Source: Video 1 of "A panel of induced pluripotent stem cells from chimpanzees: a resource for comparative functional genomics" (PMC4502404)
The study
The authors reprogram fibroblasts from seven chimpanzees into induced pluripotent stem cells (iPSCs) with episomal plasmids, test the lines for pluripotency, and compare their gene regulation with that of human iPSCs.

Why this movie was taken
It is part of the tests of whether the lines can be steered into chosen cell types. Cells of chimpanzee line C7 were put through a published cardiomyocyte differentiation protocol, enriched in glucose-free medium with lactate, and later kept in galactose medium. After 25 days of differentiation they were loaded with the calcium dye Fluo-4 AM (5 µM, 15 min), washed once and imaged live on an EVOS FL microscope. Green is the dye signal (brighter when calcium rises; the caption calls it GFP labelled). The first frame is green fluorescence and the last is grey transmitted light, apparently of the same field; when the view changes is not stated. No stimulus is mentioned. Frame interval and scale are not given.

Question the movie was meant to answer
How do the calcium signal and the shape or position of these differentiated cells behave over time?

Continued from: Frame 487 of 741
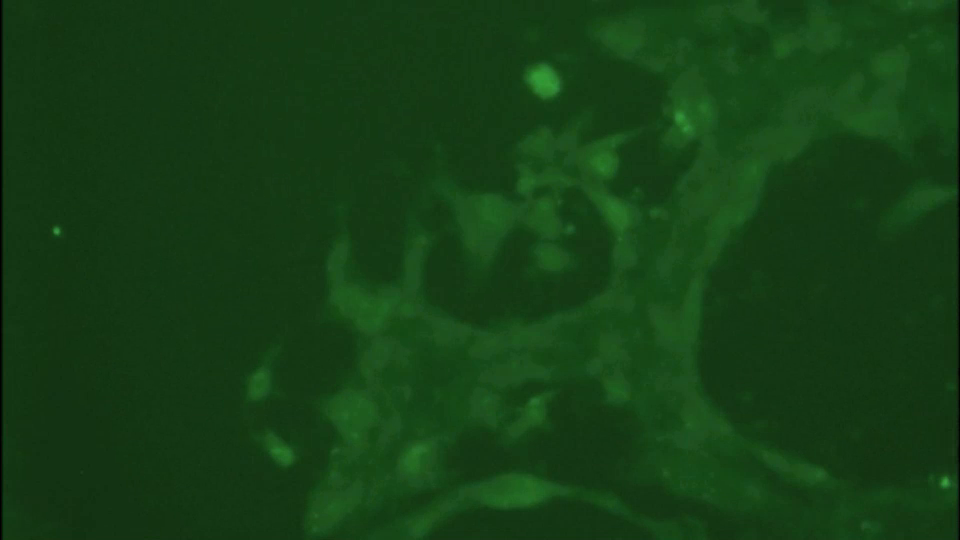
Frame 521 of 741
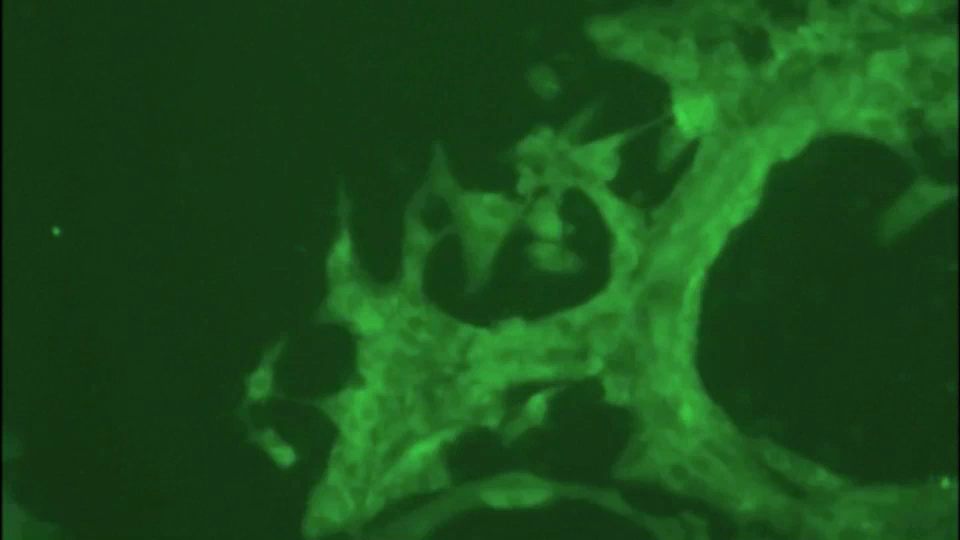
The network has fired its seventh transient: cord calcium stays flat at its floor through frame 515, then Fluo-4 leaps throughout the cords by frame 521. This beat comes about 87 frames after the sixth, so the rhythm stays steady. Repeated strong release suggests that SERCA is refilling the sarcoplasmic reticulum adequately between beats.

The cluster above the round gap has already brightened, including a tapered cell whose thin process reaches toward the cord, a possible path for excitation. The arched and marginal cells again rise only modestly at this stage, so their sluggish upstroke persists. The isolated round cell loses its own signal mainly by frame 504 and stays dim as the network fires, so it still behaves as uncoupled. The cord's edge along the large gap is still at frame 519, when calcium is already climbing, and has begun to draw inward by frame 521, so contraction again starts just behind calcium.

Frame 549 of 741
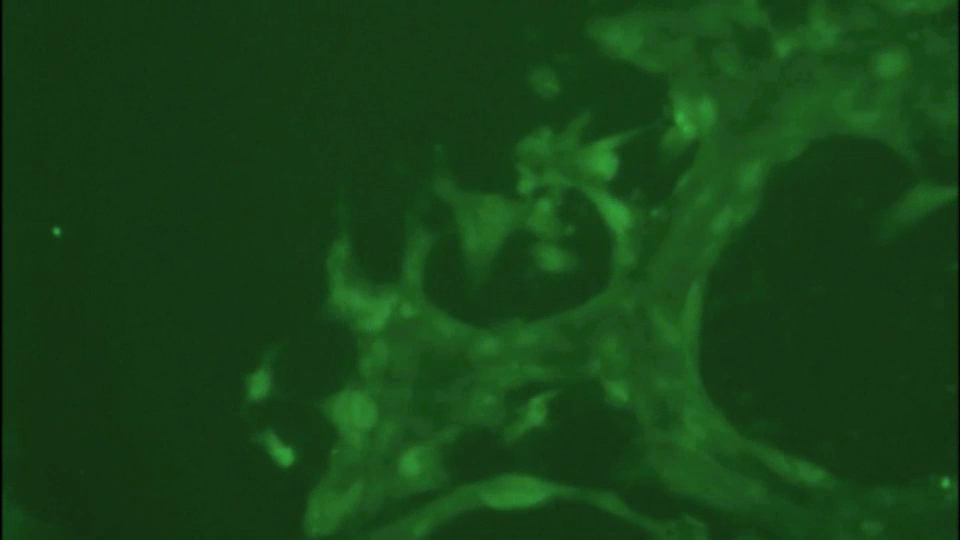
The network is clearing its seventh transient. Fluo-4 in the cords stays near its peak through about frame 530, falls most steeply between frames 530 and 540, and approaches its floor by frame 549. The repeated steep-then-slow decay suggests that SERCA and sodium-calcium exchange still work well after seven beats, with no obvious slowing of relaxation.

The cord shortens and lengthens with it: its edge along the large gap is furthest in around frames 527 to 529, half returned by about frame 537 and at rest by frame 547. The shift is as large as in earlier beats, so the mechanical response also holds up.

As the thick cords empty, they reveal scattered cells still holding calcium: rounded cells embedded in the left part of the sheet, and slender cells lining the gaps. Slow clearance is therefore not confined to the poorly connected margin. These cells share the excitation but probably have less SERCA or exchanger activity, reflecting uneven maturity or a mixture of cell types; heavier dye loading or buffering could add to the contrast.

The tapered cell above the round gap, the arched cell and the marginal cells also remain conspicuous. The isolated round cell stays dim, again without joining the beat.

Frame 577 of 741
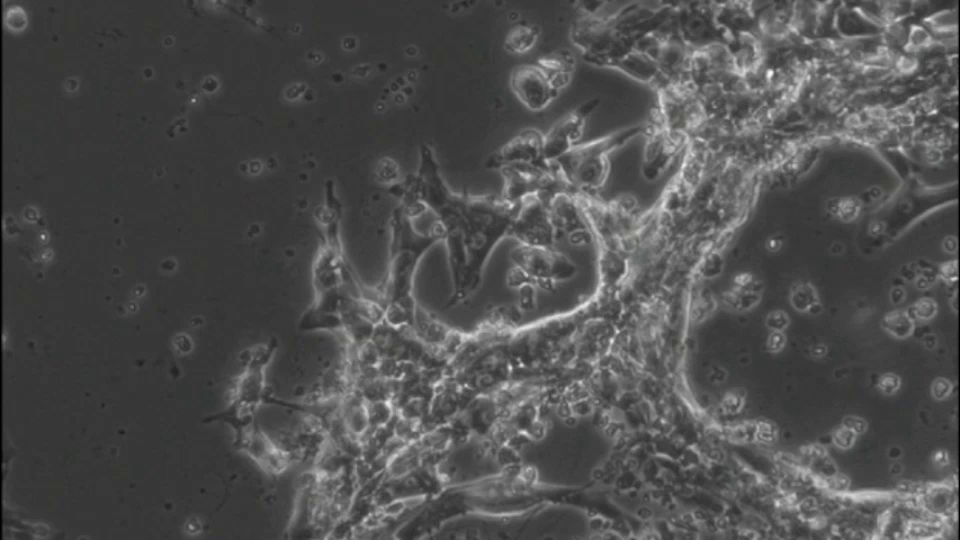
The network approaches diastole, with Fluo-4 in the cords dimming slightly more by frame 554, and the isolated round cell just starts to brighten. The view then changes to transmitted light, so calcium can no longer be followed. The small, uniform offset from the fluorescence view is a channel shift, not contraction.

The tissue then contracts. It is still until about frame 565; the edge of the thick cord along the large gap then draws inward, is furthest in near frame 573 and has only begun to return at frame 577. The whole network takes part: the cord's lower limb is pulled up, the left part of the sheet moves toward the middle and the tissue above the large gap moves toward the upper junction, while bodies lying free in the gap stay put. This beat starts about 47 frames after the last calcium upstroke. Earlier contractions began within a few frames of one, so the transmitted-light view was probably recorded separately.

Smooth cables of tissue stretch along the gap edges, supporting tension between attachment points. The marginal cells are spread and branched, and processes reach the sheet, a likely route for their shared excitation. The isolated round cell is a large, poorly spread body with smaller rounded ones attached and no clear link to the cords, which fits its independent calcium releases and possibly stress. The gaps I called cell-free hold many rounded bodies that lacked Fluo-4 signal, probably dead cells and debris, perhaps partly from lactate selection.

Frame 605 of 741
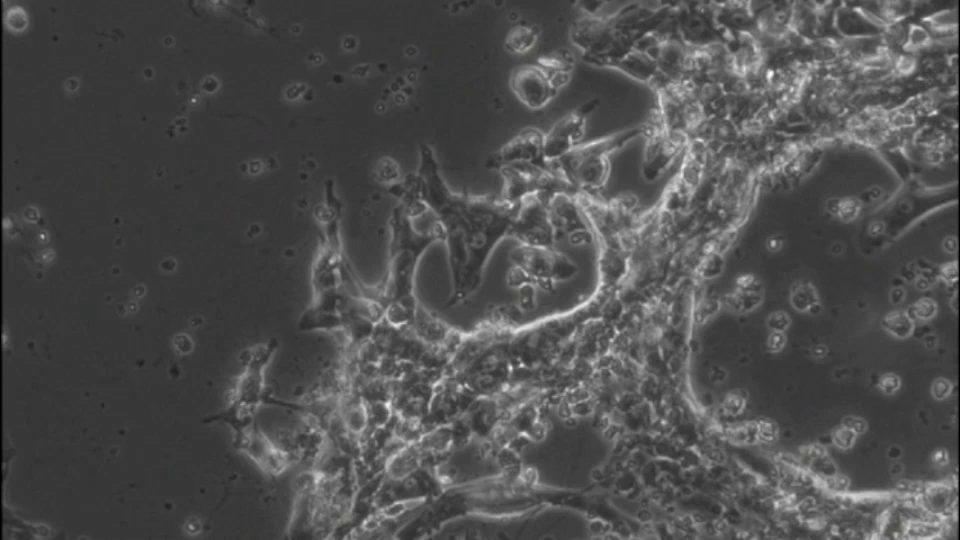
The network relaxes from its contraction and comes to rest. The edge of the thick cord along the large gap moves back outward, toward the gap, mostly between frames 577 and 585, and is still from about frame 595 through frame 605. The tissue near the upper junction, the cord's lower limb and the left part of the sheet return with it, while the free bodies lying in the gap hold position, so this is tissue movement and not stage drift. Calcium leaving troponin would release the myofilaments and let the tension along the network stretch the tissue back.

The cells around the round gap keep a different time course. As the cord lets go, the tapered cell and the rim beside the cord swing away from it, and only then settle back by about frame 595. These cells also cleared Fluo-4 late, so they are probably still pulling after the cord has relaxed, although passive recoil could contribute.

The marginal cells and the isolated round cell also shift back, by much less than the cord. The round cell's calcium was independent of the network, so it is probably dragged along passively through neighbouring tissue or shared attachments.

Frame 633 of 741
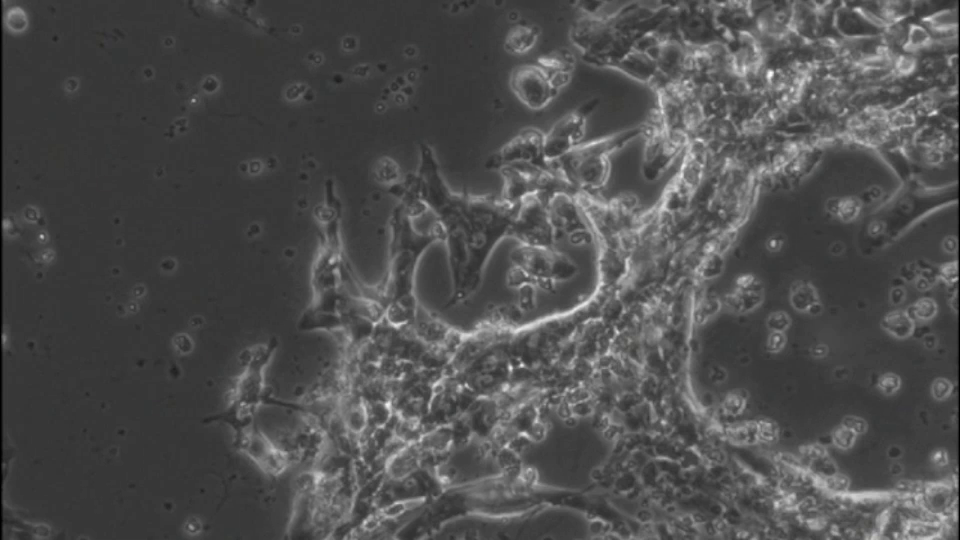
The tissue is mechanically quiet. From frame 605 to 633 the cord's edge along the large gap, its upper junction, its attached cells and the rest of the sheet hold position, at the rest length reached after the last relaxation. The myofilaments are therefore probably unloaded of calcium, with passive tension alone setting the shape of the gaps.

No movement accompanies the time near frame 607, when the calcium record would have placed its next beat. That agrees with the transmitted-light view having been recorded separately, so that its beat phase is unrelated to the calcium record. The contraction seen here began near frame 566; if the tissue keeps the same rhythm of 87 to 89 frames, the next shortening is due around frame 653 to 655.

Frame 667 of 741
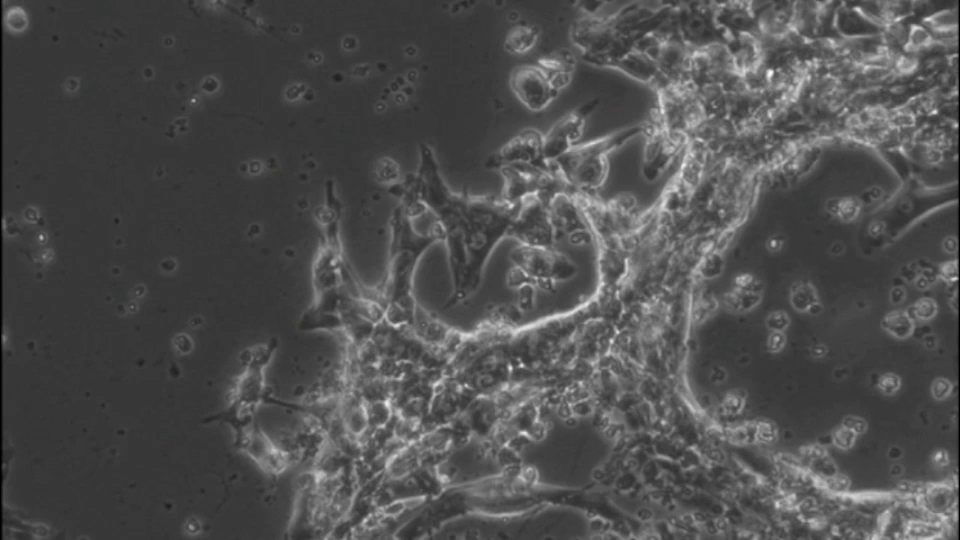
The network contracts again, when the rhythm predicted. The cord's edge along the large gap holds still through about frame 651, draws inward, away from the gap, from frame 653, is furthest in near frame 663 and is already about halfway back at frame 667, while the streaked tissue inside the cord rearranges. The free bodies in the gap do not move, so the tissue itself is pulling.

The start follows the previous one, near frame 566, by about 87 frames, the same as the calcium rhythm. Calcium is probably binding troponin and engaging the myofilaments, as the Fluo-4 record showed for earlier beats, though nothing reports calcium here. The cord's lower limb, the left part of the sheet and the tissue above the large gap all move inward together, so the shortening is shared across the network. The small displacement suggests shortening against firm attachments, or weak, immature force.

The round gap's rim beside the cord is carried toward the cord and then starts back the other way. The marginal cells and the isolated round cell move by only about a fifth as much as the cord's edge, in step with this beat.

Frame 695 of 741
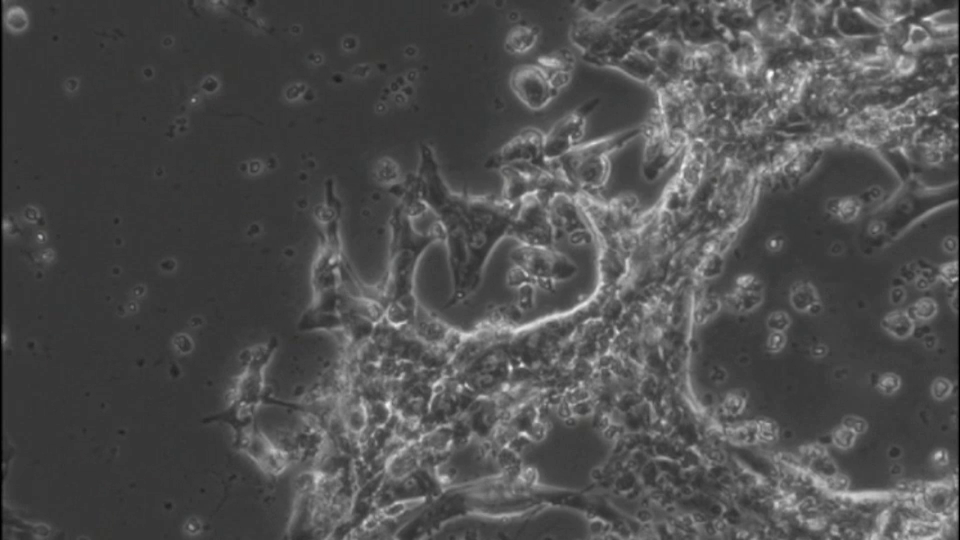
The network finishes relaxing, completing the beat. The cord's edge along the large gap covers the rest of its way outward between frames 667 and about 675, the cell attached to that edge settles with it, and both stay near rest through frame 695. The free bodies in the gap stay put, so the tissue itself is lengthening, probably as calcium leaves troponin and the stretched cord recoils between its attachments.

The cord stayed strongly shortened for roughly 12 frames, and the whole twitch took a little over 20. The contractions seen with Fluo-4 lasted about as long, and the half-relaxation near frame 667 follows the previous one by about 87 frames, the calcium interval. That close match suggests the two views share a frame rate as well as a rhythm, even if recorded separately.

The tapered cell and the rim beside the cord again swing away from the cord while it relaxes, out to about frame 671, and settle by about frame 685, repeating the late pull of cells that clear calcium slowly. The marginal cells and the isolated round cell complete their small return. The next shortening would be due around frame 740.

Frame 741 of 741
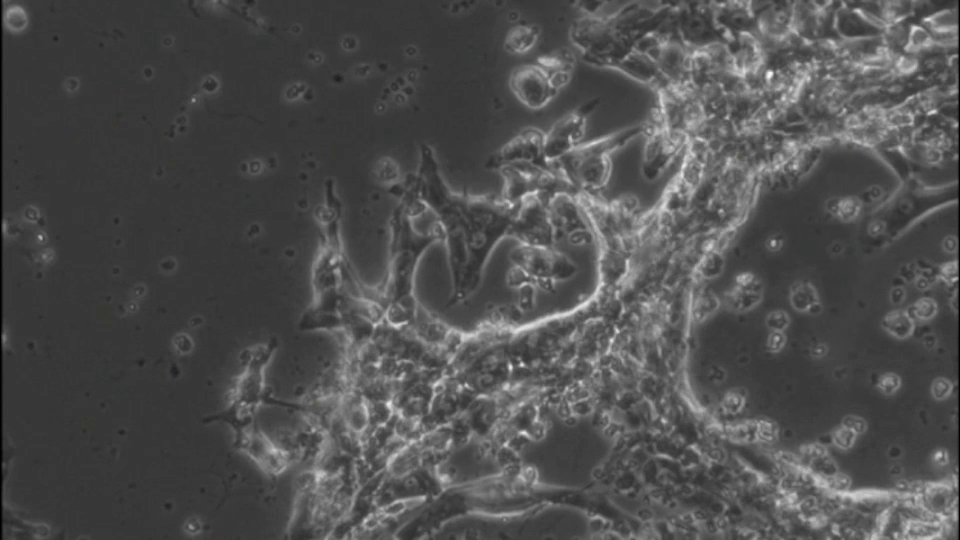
The network starts another contraction just as the movie ends, when the rhythm predicted it. The cord's edge along the large gap holds still through frame 733, then draws inward, away from the gap, by frame 741, while the streaked tissue inside the cord rearranges. The cord's lower limb, the left part of the sheet and the tissue above the large gap start inward as well. The free bodies in the gap stay put, so the tissue is pulling, probably as calcium again binds troponin and engages the myofilaments.

The previous shortening began near frame 653, so this one follows after about 85 to 88 frames. That matches both the spacing of the two earlier shortenings here and the calcium rhythm of 87 to 89 frames, supporting a self-paced tissue in which each transient drives a small twitch. The Fluo-4 record supports that link directly, because there the cord's edge moved inward just after each calcium rise, although no calcium is reported in this view. The movie stops before the shift reaches its full size and before any relaxation.

The isolated round cell and the marginal cells have hardly moved yet, as expected this early, since they also lagged the cord in the previous beat.

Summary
The chimpanzee iPSC-derived cells work as a coupled, self-paced tissue whose cords share repeated calcium transients and contract with them, with no stimulus mentioned. Fluo-4 catches one transient already high at frame 1, then upstrokes near frames 82, 169, 256, 345, 432 and 519, spaced 87 to 89 frames apart. Each rises within a few frames and falls steeply, then slowly. From other cardiomyocytes, this fits L-type calcium entry, sarcoplasmic reticulum release, then clearance by SERCA and sodium-calcium exchange (PMC3069979). Gap junctions probably spread the excitation.

With every transient the edge of the thick cord draws away from the large gap by less than a tenth of the cord's width, and returns as calcium falls. In transmitted light, from about frame 555, the same movement starts near frames 566, 653 and 739, again about 87 frames apart. The first starts about 47 frames after the last calcium upstroke, out of phase with the calcium rhythm, so this view was probably recorded separately.

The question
The movie answers it well in relative terms. The connected cells brighten together seven times at a steady rhythm, with the full rise and fall visible around frames 82 to 125, 169 to 207 and 519 to 549. Their shape changes with it: the cord's edge moves inward just after calcium rises (frames 83 to 87), stays in to about frame 93 and is nearly back by frame 103. Calcium leads movement, as in other iPSC-derived cardiomyocytes (PMC5754453). At matching Fluo-4 levels the edge lies further in during the fall than during the rise, and transmitted light shows a movement of similar size at the same place, so it is not merely a brightness effect. Transmitted light shows that the lower limb, the left part of the sheet and the tissue above the large gap also pull inward, while free bodies in the gap stay put. The network keeps its overall architecture. Without a frame interval or scale, neither beating rate nor absolute shortening can be measured, and no travelling front is resolved, so the pacemaker is not located.

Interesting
First, the isolated round cell releases calcium slowly and outside the network's rhythm. It is already high at frame 1, and its rises start near frames 72, 212, 350 and 456, with another just beginning at frame 553. In transmitted light it is nudged with the network's beat, so it seems to be dragged mechanically but not coupled in calcium. It could be an uncoupled myocyte, a non-myocyte or a stressed cell. I am confident its calcium is independent, unsure of its identity. Blocking ryanodine or IP3 receptors, then staining for troponin T and connexin 43, would help.

Second, the arched, marginal and some embedded cells join each beat, starting within the same few frames, but rise gradually and take roughly 20 frames to lose half their signal, against 10 to 14 in the cords. This may reflect less SERCA or exchanger activity, stronger buffering or mixed cell types. The delay is clear, the cause uncertain. Ratiometric calcium imaging with SERCA and troponin staining of the same cells could separate these.

Third, cells around the round gap, which also clear calcium late, swing away from the cord while it relaxes (frames 577 to 585 and 667 to 671). They probably still pull after the cord lets go, so uneven calcium clearance may make the tissue work against itself and add to its small shortening; passive recoil, firm anchorage or sparse myofilaments could also contribute. The movement is clear, the cause a guess. Simultaneous calcium imaging and traction-force microscopy on softer substrates, with sarcomere staining, would test it.

